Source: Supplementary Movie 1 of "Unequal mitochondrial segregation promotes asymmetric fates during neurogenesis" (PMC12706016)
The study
The authors use live imaging of the embryonic chick neural tube to follow mitochondria when neural progenitors divide, and test whether the way mitochondria are shared between sister cells is related to what those cells become.

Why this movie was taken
It is part of the basic description of progenitor divisions in unmanipulated tissue. Plasmids for mito-Cherry (red, mitochondria) and membrane-iRFP (cyan, cell membranes, so cell contours) were electroporated into the neural tube in ovo at embryonic day 2; 24 hours later the neuroepithelium was dissected, opened flat and filmed en face, looking onto its apical surface, where divisions occur. Only electroporated cells carry the markers. There is one panel: a single spinning-disk confocal plane from a z-stack, 5 µm below the apical surface. Stacks were taken every 3 min for about one hour; the printed clock runs from 0 to 63 min. White rectangles mark pairs of sister cells. The length of the scale bar is not given in the text available.

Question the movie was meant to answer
Where are the mitochondria in progenitors before, during and after division, and how are they distributed between the two sister cells?

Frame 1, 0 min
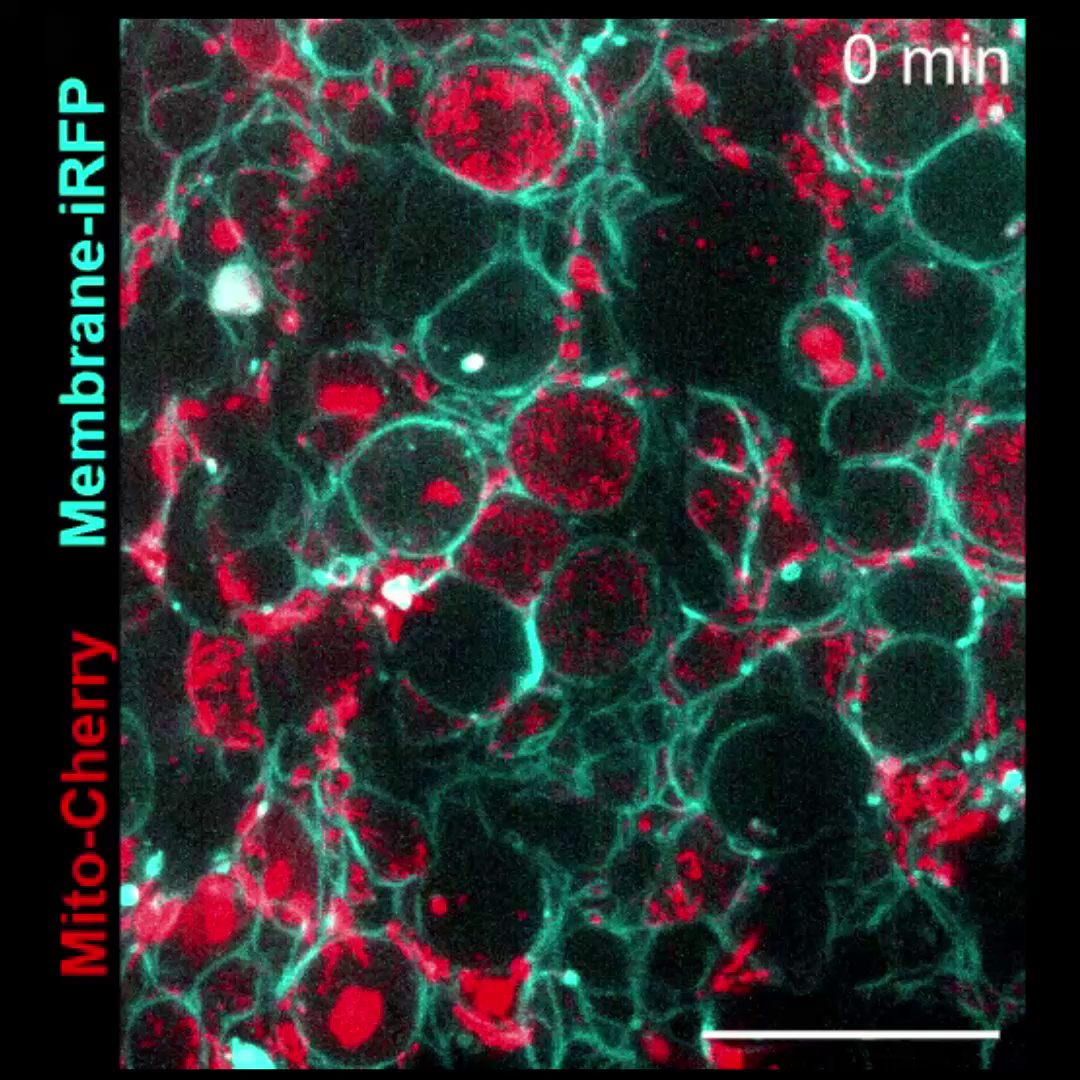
Neural progenitors of the chick neural tube form a pseudostratified epithelium in which each cell spans from the apical to the basal surface. From other work, their nuclei move toward the apical side before mitosis, and the cell rounds up there, divides and gives rise to sisters that either keep cycling or become neurons. Mitochondria cannot be made from scratch, so each sister must inherit them at division. The experiment asks where they sit through the cycle and whether the sisters receive equal shares.

Just below the apical surface, the plane now cuts across two kinds of profile. Large, round bodies, outlined by membrane-iRFP, are probably progenitors in or near mitosis; in several, mito-Cherry is spread as fine fragments across much of the section. Between them squeeze slender profiles, probably apical processes of interphase cells, with mitochondria packed into strings and clumps along the narrow cytoplasm. Labelling is mosaic: some contoured cells show little or no mito-Cherry, which reflects uneven plasmid uptake or expression and not a lack of mitochondria. A few cells hold large, compact mito-Cherry masses, possibly aggregated reporter or stressed cells. Without a DNA marker, mitotic stage is inferred from shape alone, and no sister pair is marked yet.

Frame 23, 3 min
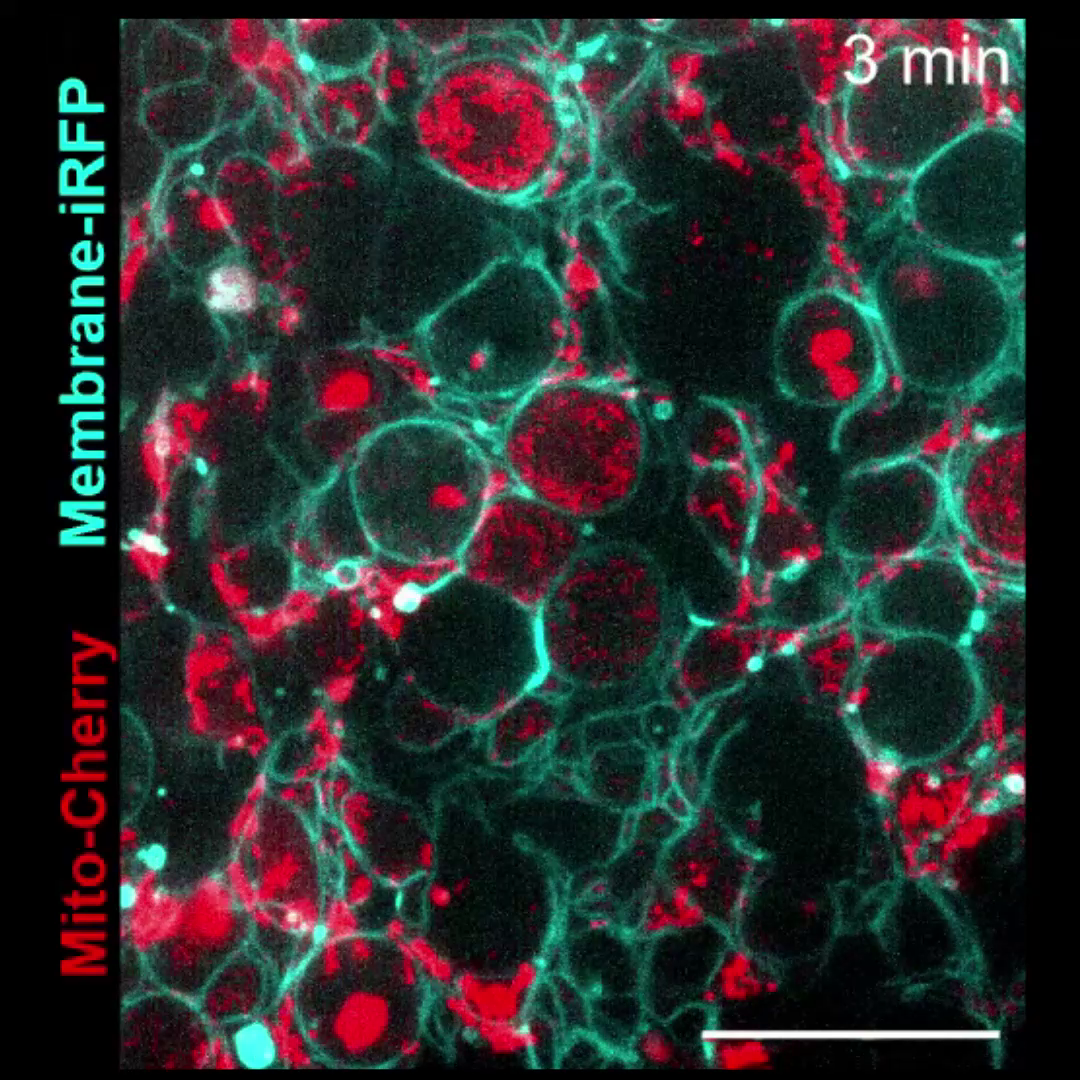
No progenitor cleaves in this interval, but several round cells show mitochondria concentrating toward the cell edge. In the large cell at the top edge, mito-Cherry already formed a patchy ring around a dimmer core at 0 min; by 3 min the ring is cleaner, just inside the membrane-iRFP contour. Probably the condensed chromosomes and the spindle occupy that centre and keep mitochondria at the periphery. In fixed chick neural tube, mitotic progenitors carry mitochondria as small dots around condensed chromosomes (PMC4447341). Neither structure is labelled here, and a small shift in the depth of the section could also sharpen a core.

Two mid-field round cells change the same way: their fine fragments are spread across the section at 0 min and become denser near the rim at 3 min, in one of them from about 1.2 to 1.6 times the central signal. Neither has a furrow, so they are probably before anaphase. Between the round cells, mitochondria remain packed in the slender processes. The compact mito-Cherry masses persist without dispersing, which fits stable aggregates better than a brief mitotic arrangement.

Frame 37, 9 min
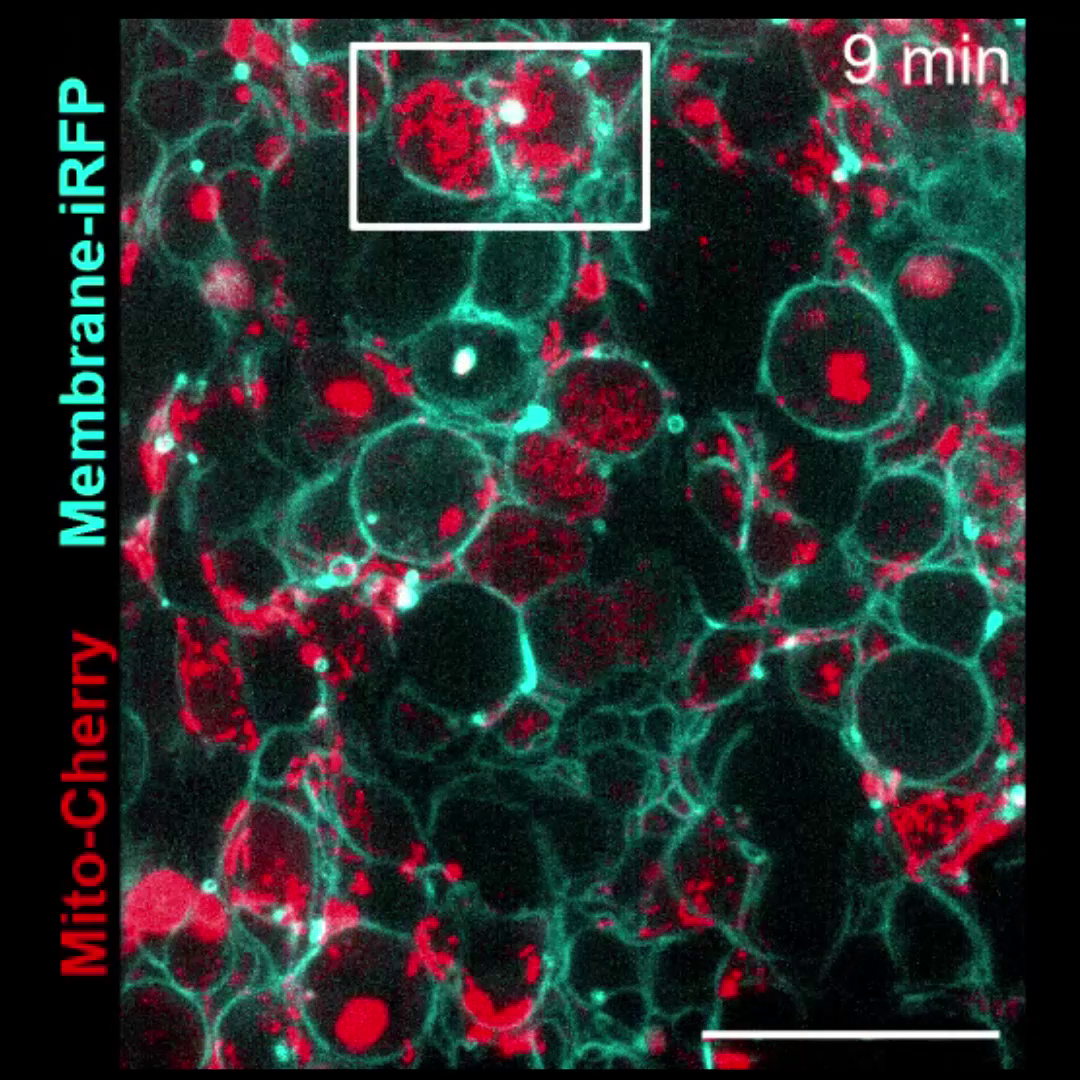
Two progenitors finish separating in these 6 minutes, and both hand mitochondria to each sister. The top cell, which held the mito-Cherry ring, is elongated at 6 min with mitochondria across its section, probably in anaphase. By 9 min membrane-iRFP divides it into the boxed pair. The upper mid-field cell is still round at 6 min, its mitochondria denser near the edge; 3 minutes later two smaller, mitochondria-filled cells lie in its place. Such dispersal may help both sisters receive a share, although in human cells even sharing still depends on actin and Myo19 (PMC4228054), so it need not be passive.

A weakly labelled progenitor below them shows the same steps most clearly. At 6 min its mitochondria flank an empty band across the cell, probably a metaphase plate seen edge-on. By 9 min the cell has lengthened at right angles to that band, and mitochondria fill its middle while the pole on one side is clear, probably in anaphase.

Beside the upper pair, a poorly labelled cell now also appears partitioned, probably by division. Farther right, a cell with a compact mito-Cherry mass widened by 6 min, either rounding up or rising into the plane, while the mass stayed undispersed.

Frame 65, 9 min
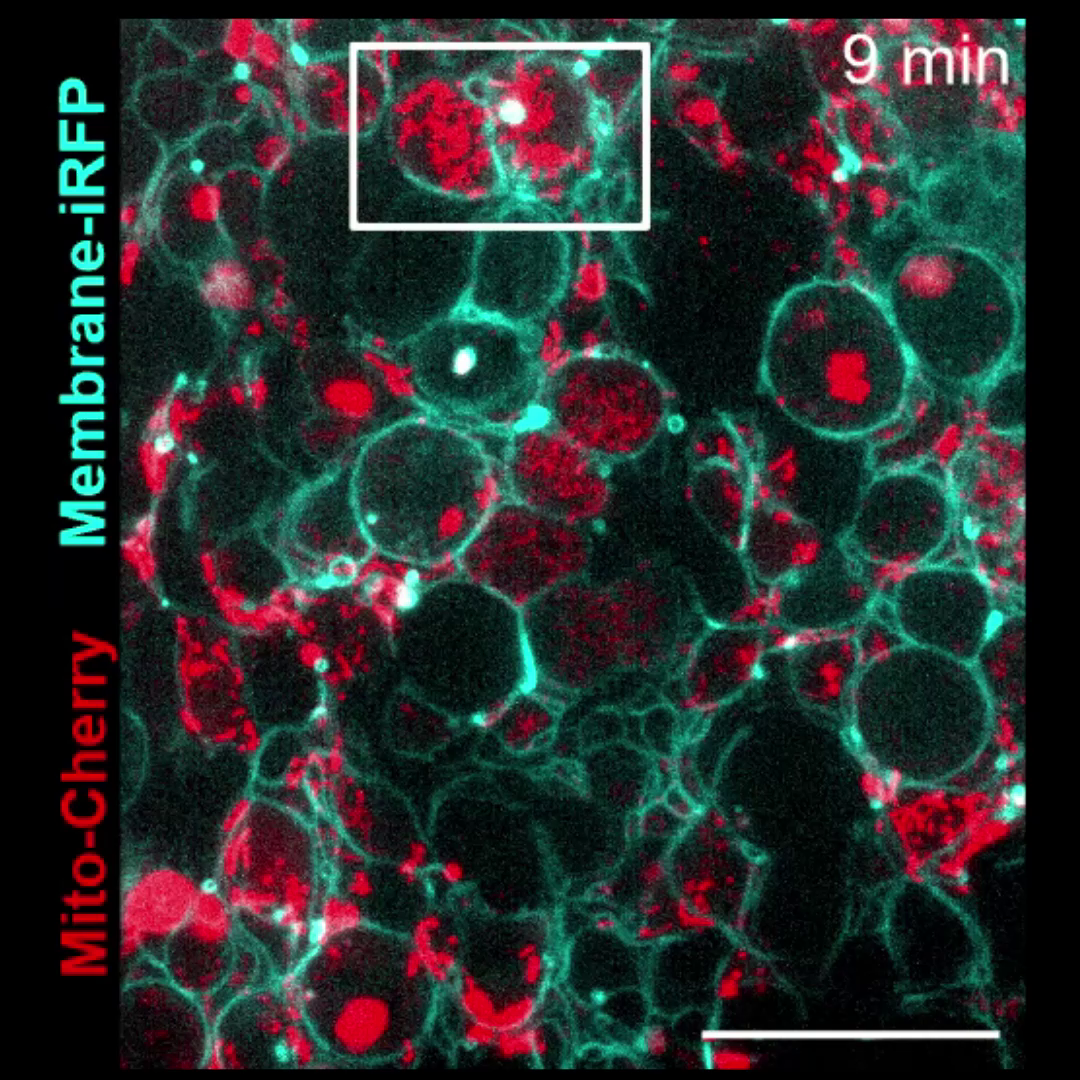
The tissue did not advance: the clock stays at 9 min and every cell keeps the same contour and mitochondrial pattern, so the movie is holding a single time point to show the boxed sisters. Nothing here can be read as mitochondria pausing or stabilising after division.

The held view does show how the newly separated sisters are arranged. Membrane-iRFP runs between them, and mito-Cherry is spread through the section of the left sister, while in the right sister it is patchier, with a gap toward its far side. That gap is probably where the still-condensed chromosomes lie: in dividing progenitors of this tissue that also carry a histone marker, sisters at this stage hold compact chromosomes away from the new boundary and mitochondria next to it. The bright body labelled by both markers near their boundary is probably debris or a reporter-rich vesicle rather than mitochondria, so it should not count toward the right sister's share. The apparent difference between the sisters could be real, or it could arise because the plane cuts them at different heights; only the whole stack could settle that.

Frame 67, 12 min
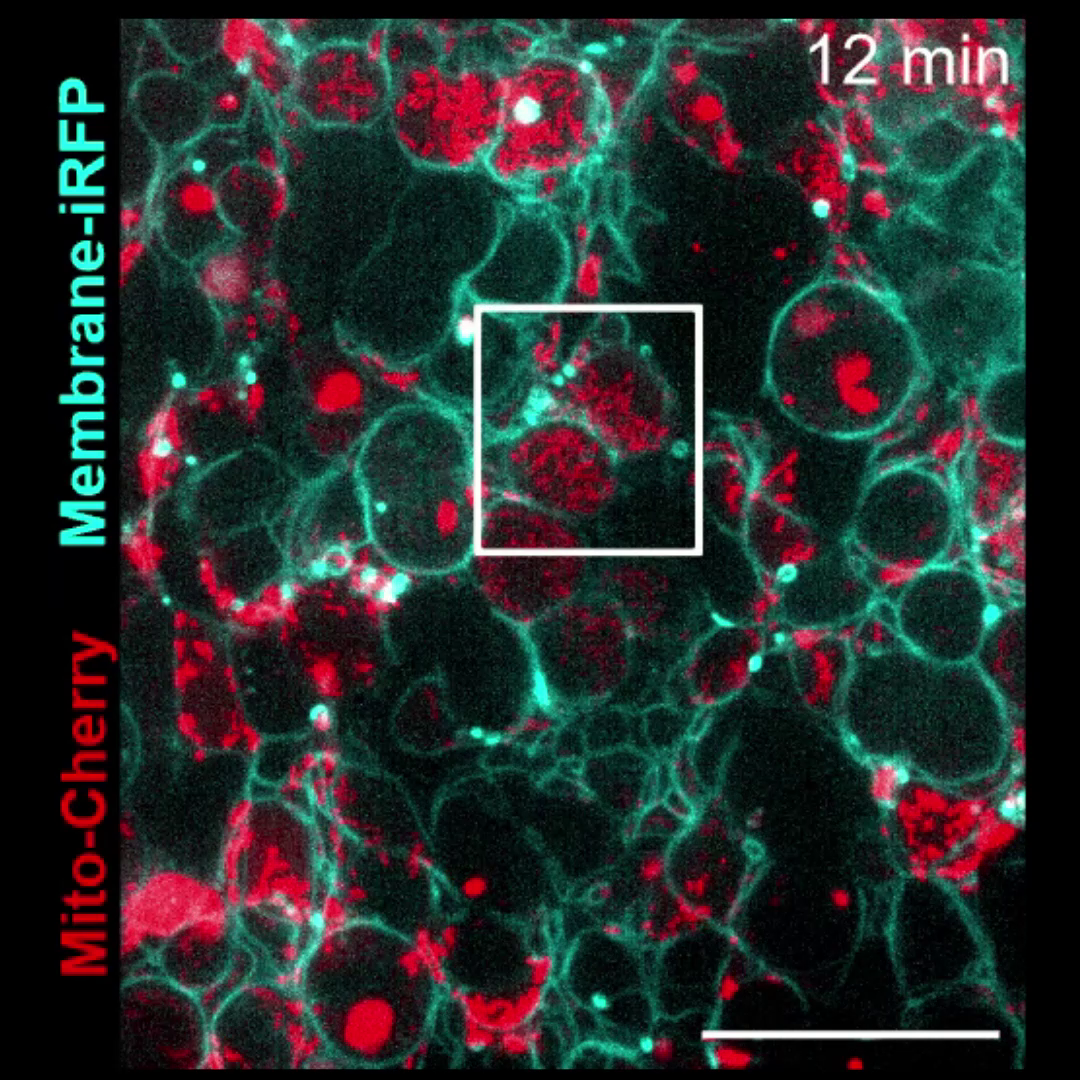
A third mid-field progenitor completes division, and both earlier pairs hold mitochondria throughout much of their sections. The weakly labelled cell, elongated at 9 min, is now two adjoining sisters with membrane-iRFP between them. In each, mito-Cherry lies on the side facing the new boundary and the outer side is clear, as expected if mitochondria had gathered between the separating chromosomes and the furrow then cut through them.

In the boxed upper pair, the shared boundary is clearer in membrane-iRFP than at 9 min, probably as the sisters finish sealing off and settle against each other. Mito-Cherry remains as many short fragments in both. The lower sister is filled fairly evenly, while the upper one has a weaker zone on its outer side, perhaps where chromosomes lie, although a tilted section could look the same.

In the top pair, the right sister has lost most of its earlier gaps and now looks nearly as full as the left, so the imbalance suggested at 9 min is weakened. The double-labelled body in the poorly labelled cell now lies at a membrane junction, so it cannot be assigned to either side. The compact mass farther right changes shape but stays undispersed.

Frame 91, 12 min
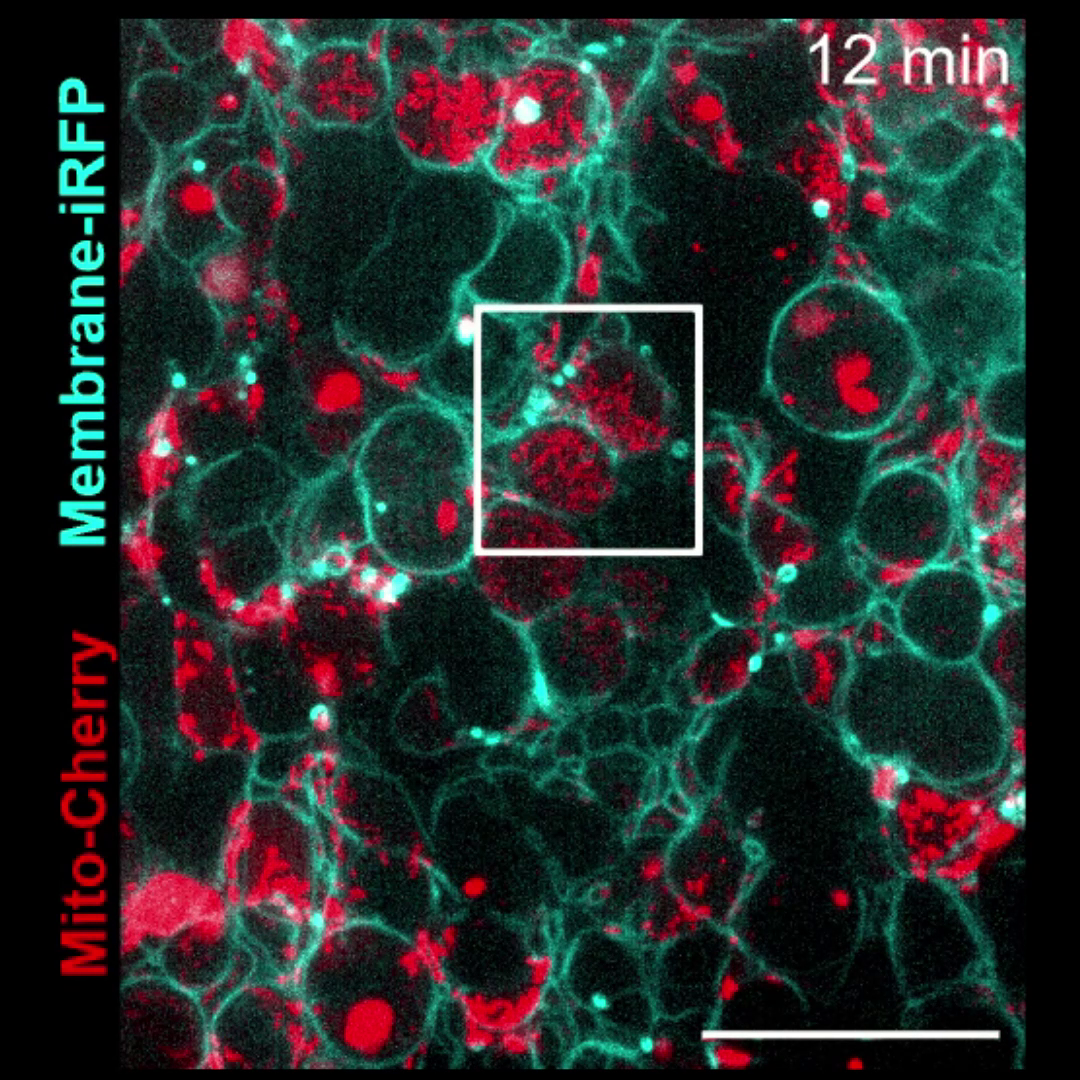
The tissue did not advance: the clock holds at 12 min, and every cell keeps the same contour and mitochondrial pattern so that the boxed mid-field sisters can be seen. The stillness therefore says nothing about how mobile mitochondria are after division.

The held view does let newborn sisters be compared with their neighbours. In both boxed sisters, mito-Cherry marks short fragments scattered through most of the section. By contrast, an elongated cell in the lower left keeps its mitochondria in a band along one side and in clumps at one end, probably because an interphase nucleus fills the middle. The sisters thus appear to retain the dispersed, mitotic-like arrangement minutes after separating, perhaps because their nuclei have not yet expanded or lie outside this plane. The lower sister looks somewhat more evenly filled than the upper, but a single section cannot establish unequal inheritance.

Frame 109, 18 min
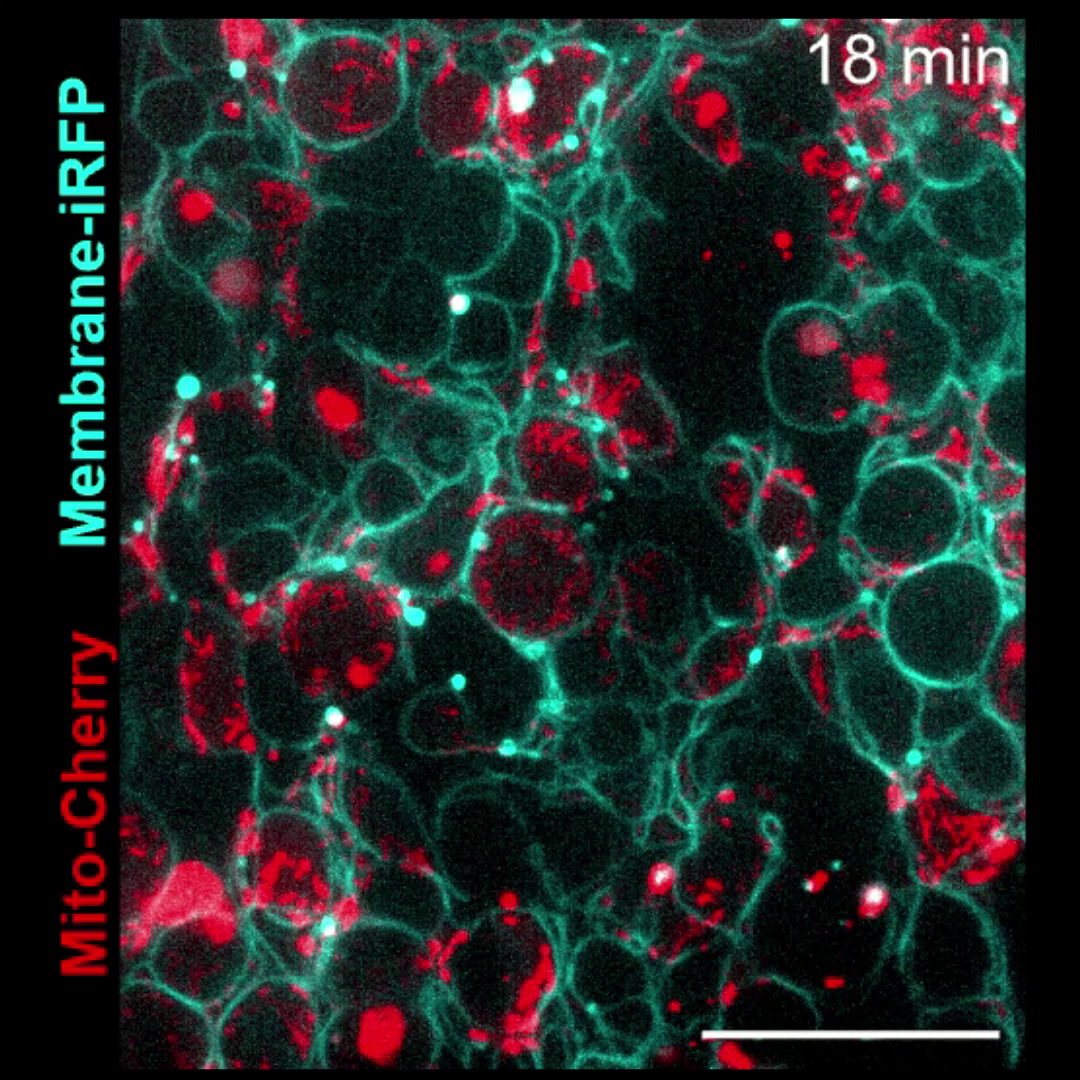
The progenitor with the compact mito-Cherry masses enters cytokinesis. It is still round at 15 min, and by 18 min its membrane-iRFP contour is notched into two lobes. So its earlier widening was probably mitotic rounding. The brightest masses lie near the cleft and a fainter one in the left lobe, still undispersed. Such bodies may be partitioned by where they happen to sit, unlike the fine fragments spread through other mitotic cells, so they are a poor guide to normal inheritance.

Beside the boxed pair's former position, the pale oval cell with one compact body has probably divided by 15 min, leaving the body in the lower of two smaller profiles.

Three more progenitors take on round, sharp contours, probably in mitosis. Just below the older pair and left of mid-field, two cells carry mitochondria mainly near the rim, in the left one about twice as strongly as in its core. At the top edge, a third widens steadily, its mitochondria as short strings across the section.

The two boxed pairs keep mitochondria in each sister, but the upper mid-field sisters' fragments look coarser and some sections shrink. They may be resuming interphase organisation or leaving the plane.

